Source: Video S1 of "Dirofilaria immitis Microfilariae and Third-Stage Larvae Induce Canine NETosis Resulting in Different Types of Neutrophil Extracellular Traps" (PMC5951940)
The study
The authors put neutrophils (PMN) isolated from the blood of beagle dogs together in vitro with two larval stages of the heartworm Dirofilaria immitis (Missouri strain): microfilariae from dog blood, and infective third-stage larvae (L3) from Aedes aegypti mosquitoes. They test whether the neutrophils release neutrophil extracellular traps (NETs: extracellular DNA fibres carrying histones and granule proteins), and what this does to the larvae.

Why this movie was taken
It is the fluorescence view of a coculture of canine neutrophils with L3. Red is Sytox Orange, a nucleic acid dye used here to show extracellular DNA. The larva has no marker of its own. The text also mentions bright-field footage under this video number; the two frames checked show a single red fluorescence panel. No clock, scale bar or labels are visible in them; the frame interval, time in coculture and larva-to-cell numbers for this clip are not stated.

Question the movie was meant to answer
In a coculture with L3, where is the DNA-positive material, what form does it take, and how does it relate physically to the larva over the clip?

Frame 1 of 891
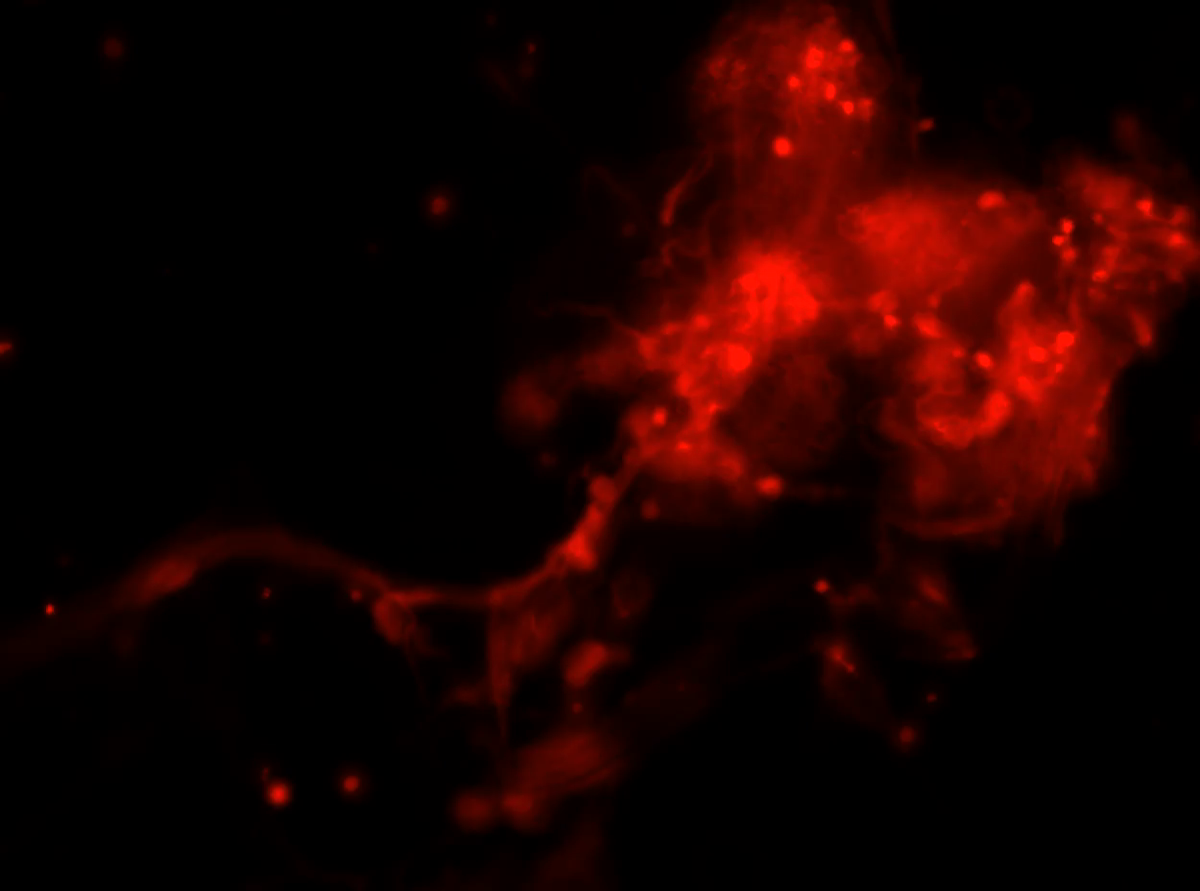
Canine neutrophils have already shed or exposed a large amount of DNA by the time this clip opens, and most of it is gathered in one thick, tangled mass rather than spread evenly through the culture. Neutrophils are short-lived phagocytes, and an infective heartworm larva, roughly a millimetre long, is far too big for one to engulf. Known from other work, neutrophils facing such targets can decondense their chromatin and expel it with histones and granule proteins as sticky NETs.

Sytox Orange enters only cells with leaky membranes, so living neutrophils stay dark. The compact bright bodies in the mass, and the few scattered away from it, are probably nuclei of dead or dying neutrophils. The hazy sheets and fine strands between them look like decondensed, spread chromatin. A long DNA-positive cord runs out from the mass, with membrane-like veils hanging from it, which suggests adhesive material drawn out under tension.

The larva carries no label, so I can only guess that it lies within or beside this material; the cord could be stretched DNA or DNA coating part of the worm. Dye alone cannot separate NETs from DNA spilled by necrosis. Movement will test whether a live larva is tethered to the mass.

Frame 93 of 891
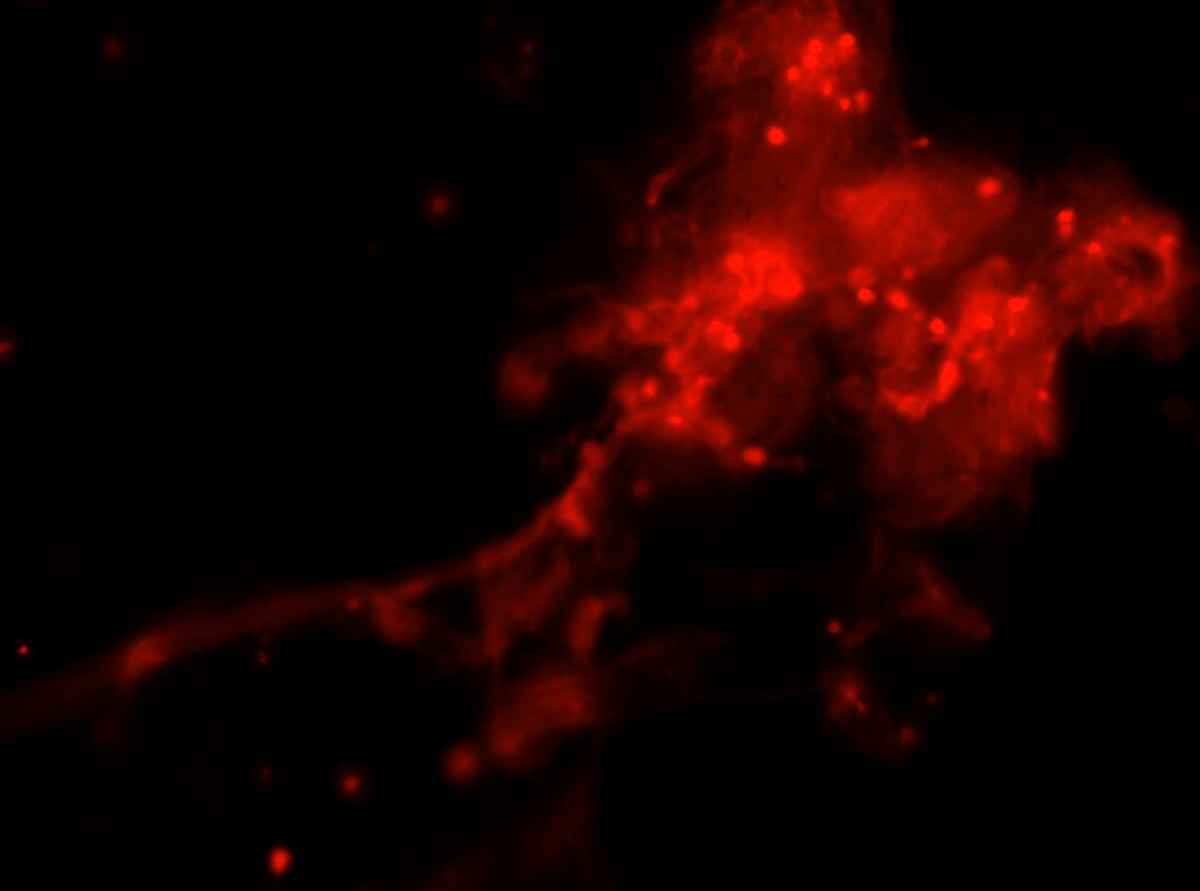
Something living is pulling on the DNA-rich network, most likely the unlabelled L3 thrashing against material stuck to it. The mass shifts back and forth by a few nuclear widths, while the cord's far end makes a full stroke: it flicks straight and arches again several times, swings down by about 13 nuclear widths near frame 55, then returns almost to where it began and is arched again by frame 69. Chromatin that can be drawn taut and recoil would do this, although a bending worm coated in DNA would look similar. Several scattered DNA-positive cells stay exactly in place, which rules out stage drift; cells stuck to the dish would not report local flow, so flow remains possible. The cord's veils move with it and stay attached.

One dead-looking cell beneath the cord swings away with it, leaves the field and returns. It hangs at the edge of a very faint DNA-positive curtain below the cord, so it is probably tethered. At the outer lobe, the material has turned or folded to expose a dark hollow with a bright rim, possibly a gap around part of the larva, or just a fold.

The DNA deforms but does not visibly tear or spread. This fits cohesive, elastic chromatin, and I see no clear new release.

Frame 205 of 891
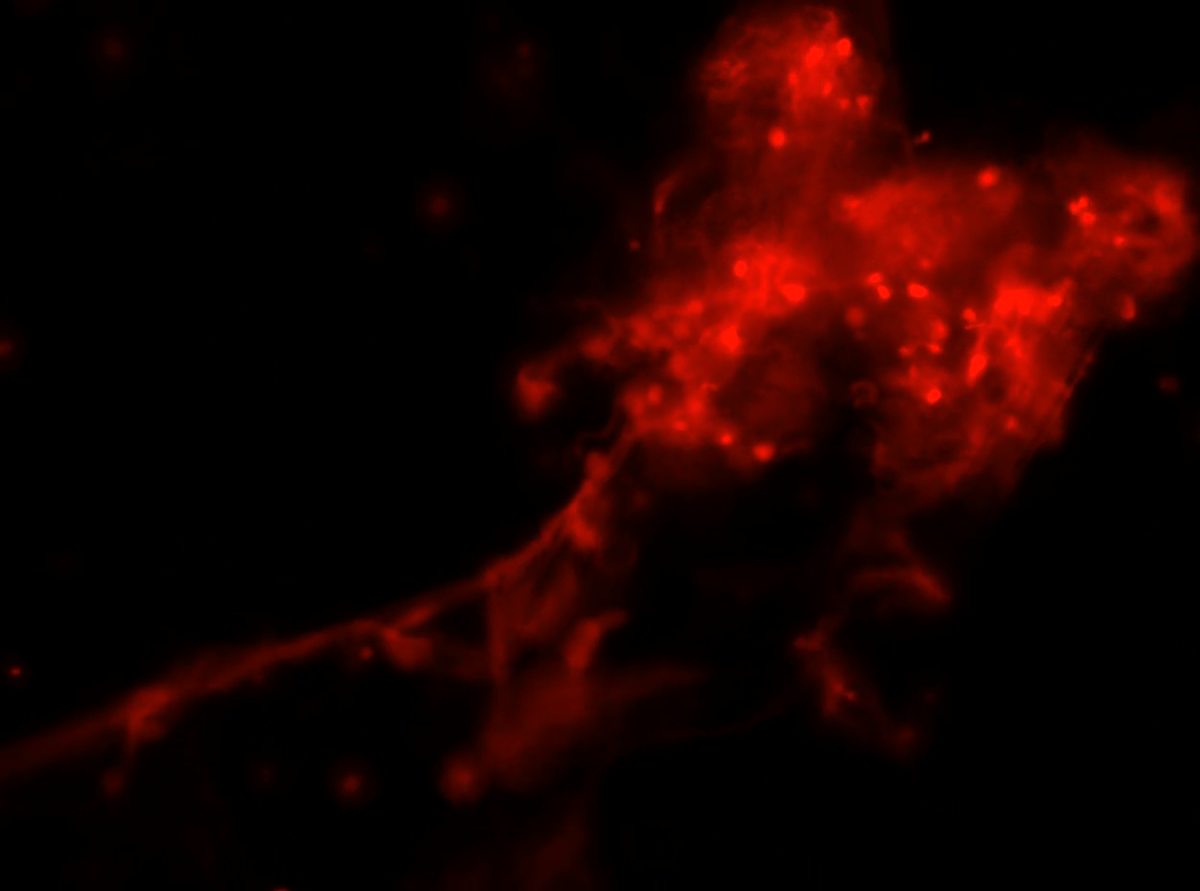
The tugging continues, and the DNA-rich material keeps yielding without letting go, as expected if a live but unseen L3 is bending against it. The outer lobe swings away, losing its dark hollow, then turns back and partly shows it again, so the hollow is a reversible fold or gap rather than a lasting hole. Early in this swing, the neighbouring sheet draws into parallel oblique strands along its free edge. Chromatin pulled along one axis would align this way; the strands later relax only in part.

The cord straightens again and keeps its veils. A dead-looking cell beneath it moves with it and now appears joined by a thin thread, direct support for tethering, while other scattered cells stay put. The compact cell at the edge of the field drifts mostly out of view.

More bright nuclei stand out in the mass, but focus also changed, so I would not read them as new deaths or new NET release.

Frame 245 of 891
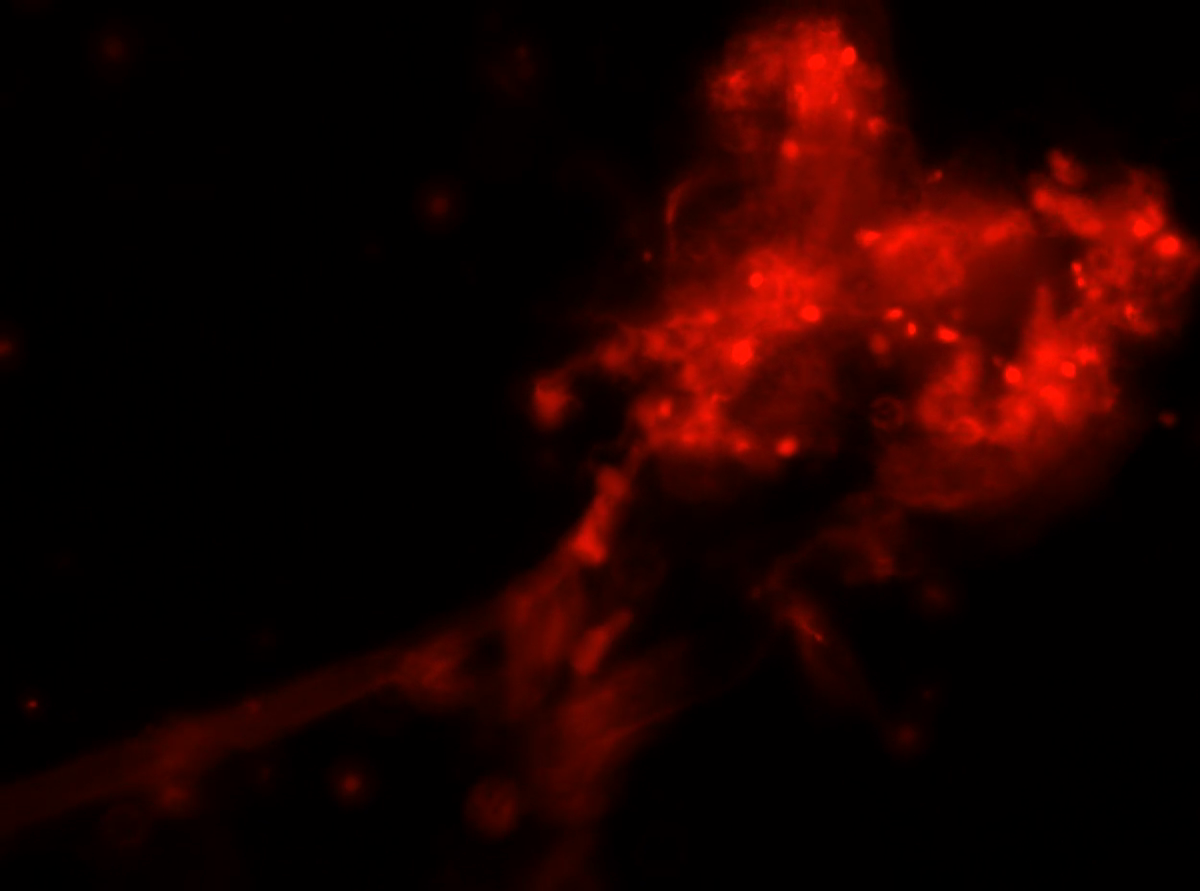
The DNA-rich mass is now twisting as well as being tugged, and its outer half yields far more than its core. Bright nuclei near the centre keep their spacing as they shift together, whereas the outer lobe turns, brings new nuclei and ragged edges into view, and a dark gap opens between it and the core. An unseen L3 levering within or beside the outer lobe would explain this, and the gap could mark part of its body, but it could also be an unfilled fold.

The parallel strands are clearest early, then disappear as their sheet gathers into a bright, thick ridge with a hazy skirt. Slackening and folding of chromatin probably explain this better than DNA loss or new release.

The cord sags and blurs, partly from leaving focus, while its veils swing toward the mass. A small DNA-positive speck beside it moves too, yet other scattered cells stay still. The lobe remains joined to the mass, with no clear sign that the larva has broken free.

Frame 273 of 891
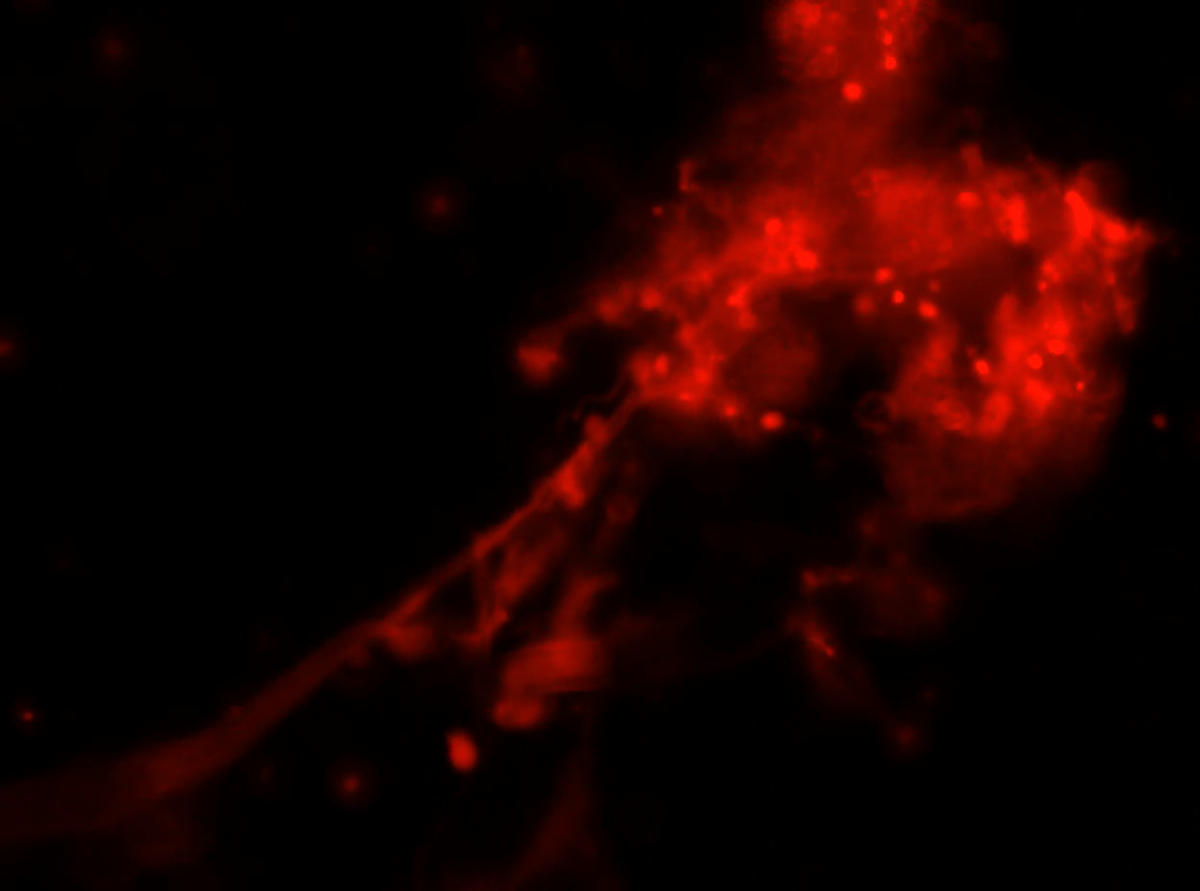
The pull on the DNA-rich mass now changes direction, and the strain runs through it in sequence from the cord to the upper lobe. Little moves at first; then the outer lobe folds back toward the core, narrowing but not closing the gap, while a few fine straight strands span from the upper lobe to its edge. The cord's far end sags, then abruptly whips back up by about seven nuclear widths and lifts its near end too. Only after that is the upper lobe hauled partly out of view, as the cord's far end drops again and its near part resolves into a taut line with a web of struts. An unseen L3 making an uneven, jerky bend would explain this, since scattered cells remain fixed, but the delay between cord and lobe means two separate pulls are also possible.

The lower veil gathers into a dense, folded clump, and a thin, faint thread still joins it to the strand below. The dead-looking cell beneath the cord is carried along and sharpens, so its brightening is probably refocusing rather than fresh dye entry. Nothing clearly detaches.

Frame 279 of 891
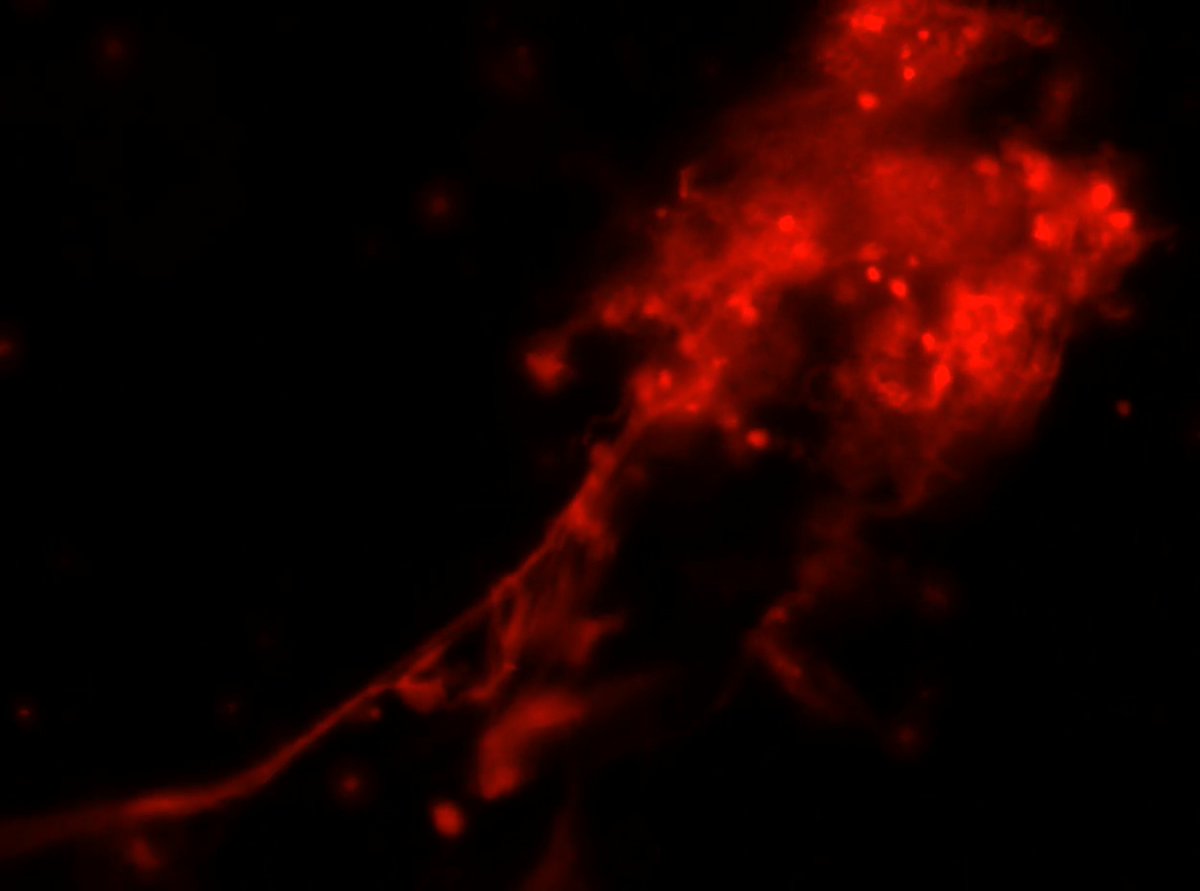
The pull on the DNA-rich mass peaks and only then begins to ease. The upper lobe is first carried further sideways, away from the cord, by about two nuclear widths, and then drifts slowly back into view, a faint strand bridging between it and the outer rim. The outer lobe closes further on the core: its nuclei move inward by about four nuclear widths while those in the core move less than one, so the gap narrows by folding rather than by the whole mass shifting. As its lower sheet draws in, fine strands show along the outer edge, probably chromatin pulled along the new line of strain. A live L3 re-bending could drive this; elastic recoil may explain the slow return, but not the further outward haul.

The cord swings away from the mass and bows, carrying its veils and the dead-looking cell beneath it; its far end sharpens to a thin line, mostly through refocusing. A small DNA-positive speck outside the outer lobe shifts with the lobe, suggesting another unseen tether, while other scattered cells stay fixed. The faint thread from the lower veil still reaches the strand beyond it, so that link has survived the jerk.

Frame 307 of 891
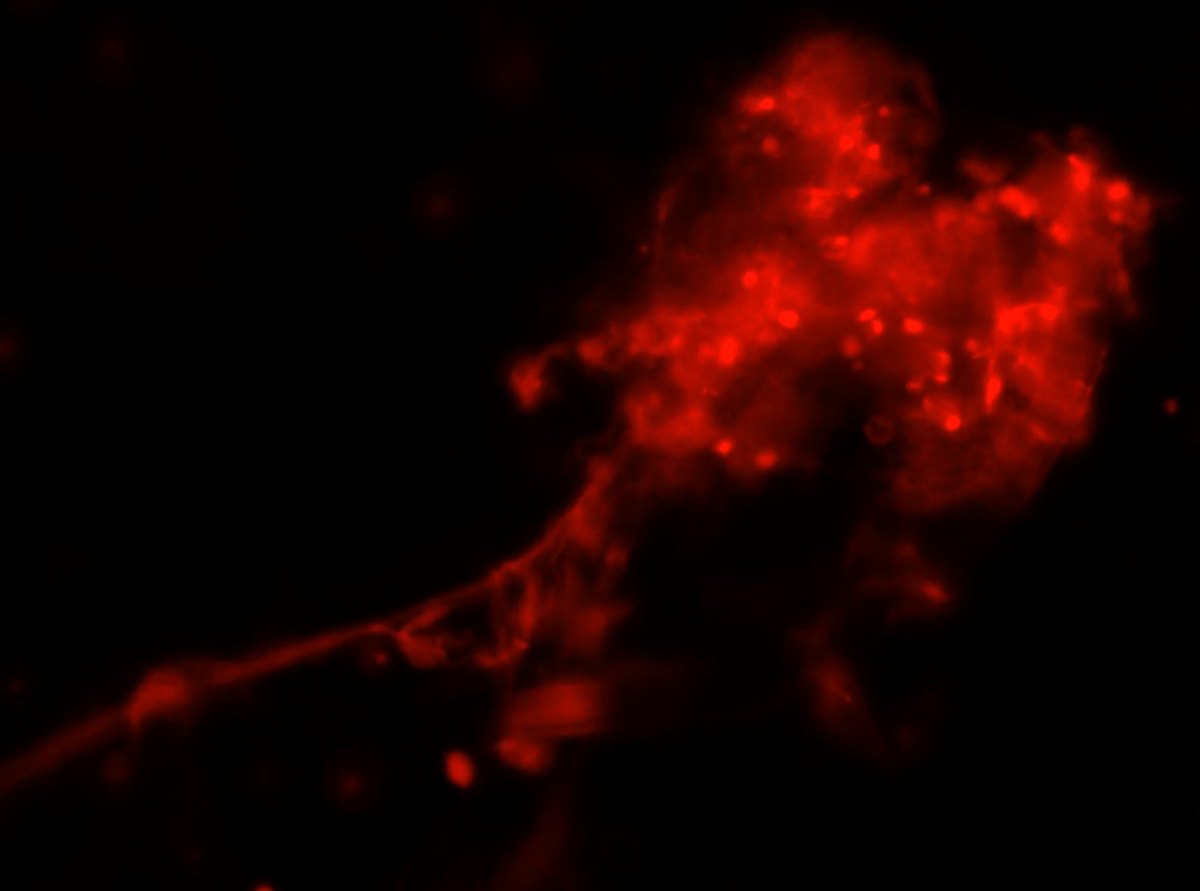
The DNA-rich mass yields slowly at first, then is abruptly compressed from above while the cord's far end is swept toward the mass. Both ends move together, which suggests one driver, probably the unseen L3 flexing, although two separate pulls are possible. The upper lobe swings back fully into view, and its nuclei travel farther than those in the core, so the material between them folds or compresses rather than shifting as a block.

Before this jerk, oblique strands sharpen along the outer lobe's lower sheet, then blur as the sheet rounds up, again consistent with chromatin loading and slackening. The cord bends near its veils, which stay attached, and a clump on its far part brightens, mostly by turning into focus. Not every scattered cell is independent: a faint speck near the cord's far end moves with it, while others stay fixed.

Below the outer lobe, the hanging strand now looks broken into patches. It may be thinning, but defocus could hide a connection, so I would not call it a tear.

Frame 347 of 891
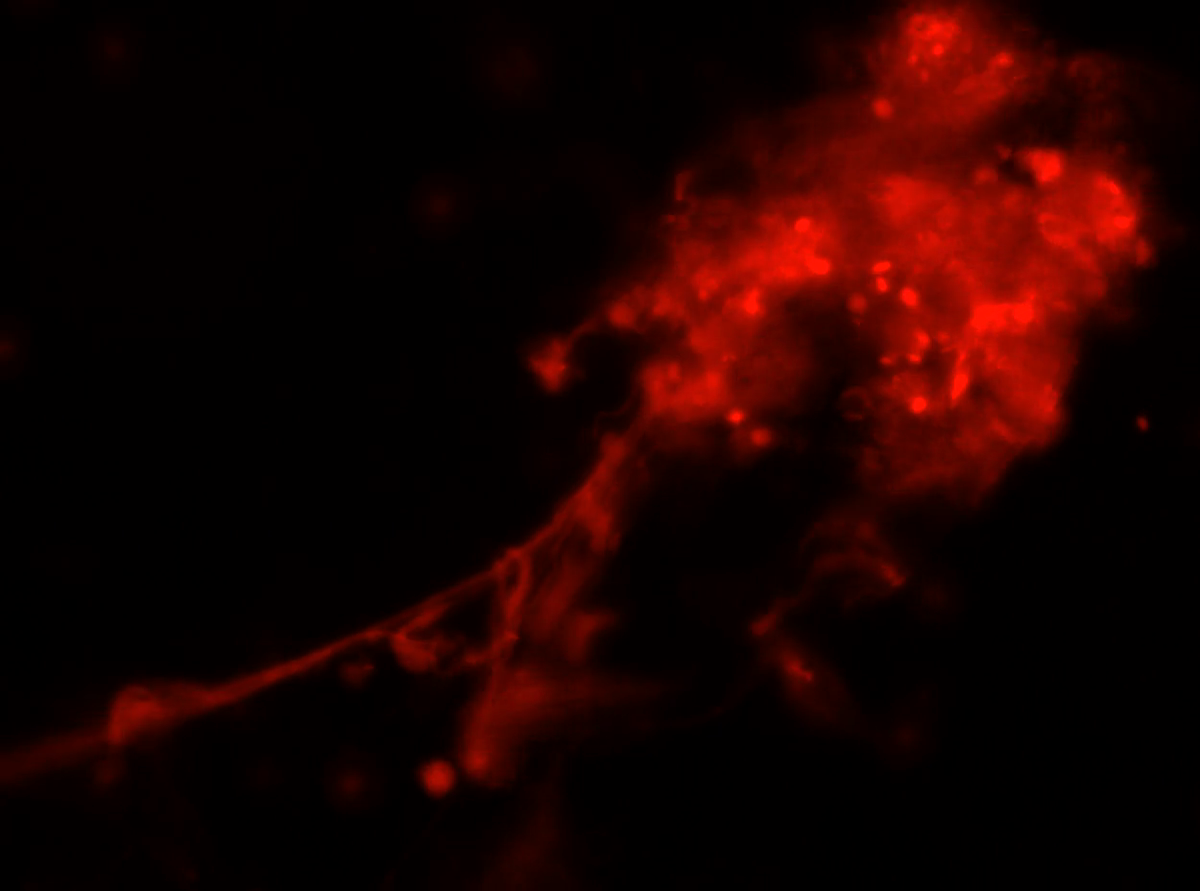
The strain reverses again, and the compression seen last time is undone: something, probably the unseen L3, draws the DNA-rich mass out lengthwise. A brief tug first lifts the dead-looking cell beneath the cord, and a compact cell at the field's edge bobs with it. The upper lobe then jerks outward, settles back a little, holds, and is pulled again, partly out of view. The material behind it thins into an obliquely streaked sheet, as chromatin would when stretched. Upper core nuclei follow the lobe farther than those at the lower margin, while the outer lobe moves inward and narrows the gap, so the mass shears.

The lower veil lengthens toward the dead-looking cell. The hanging strand now shows an arc between patches, and a faint thread appears to reach the veil, so the earlier apparent breaks were probably defocus rather than thinning to failure. The speck outside the outer lobe again follows it, supporting a tether. I see no clear tearing, escape or new DNA release.

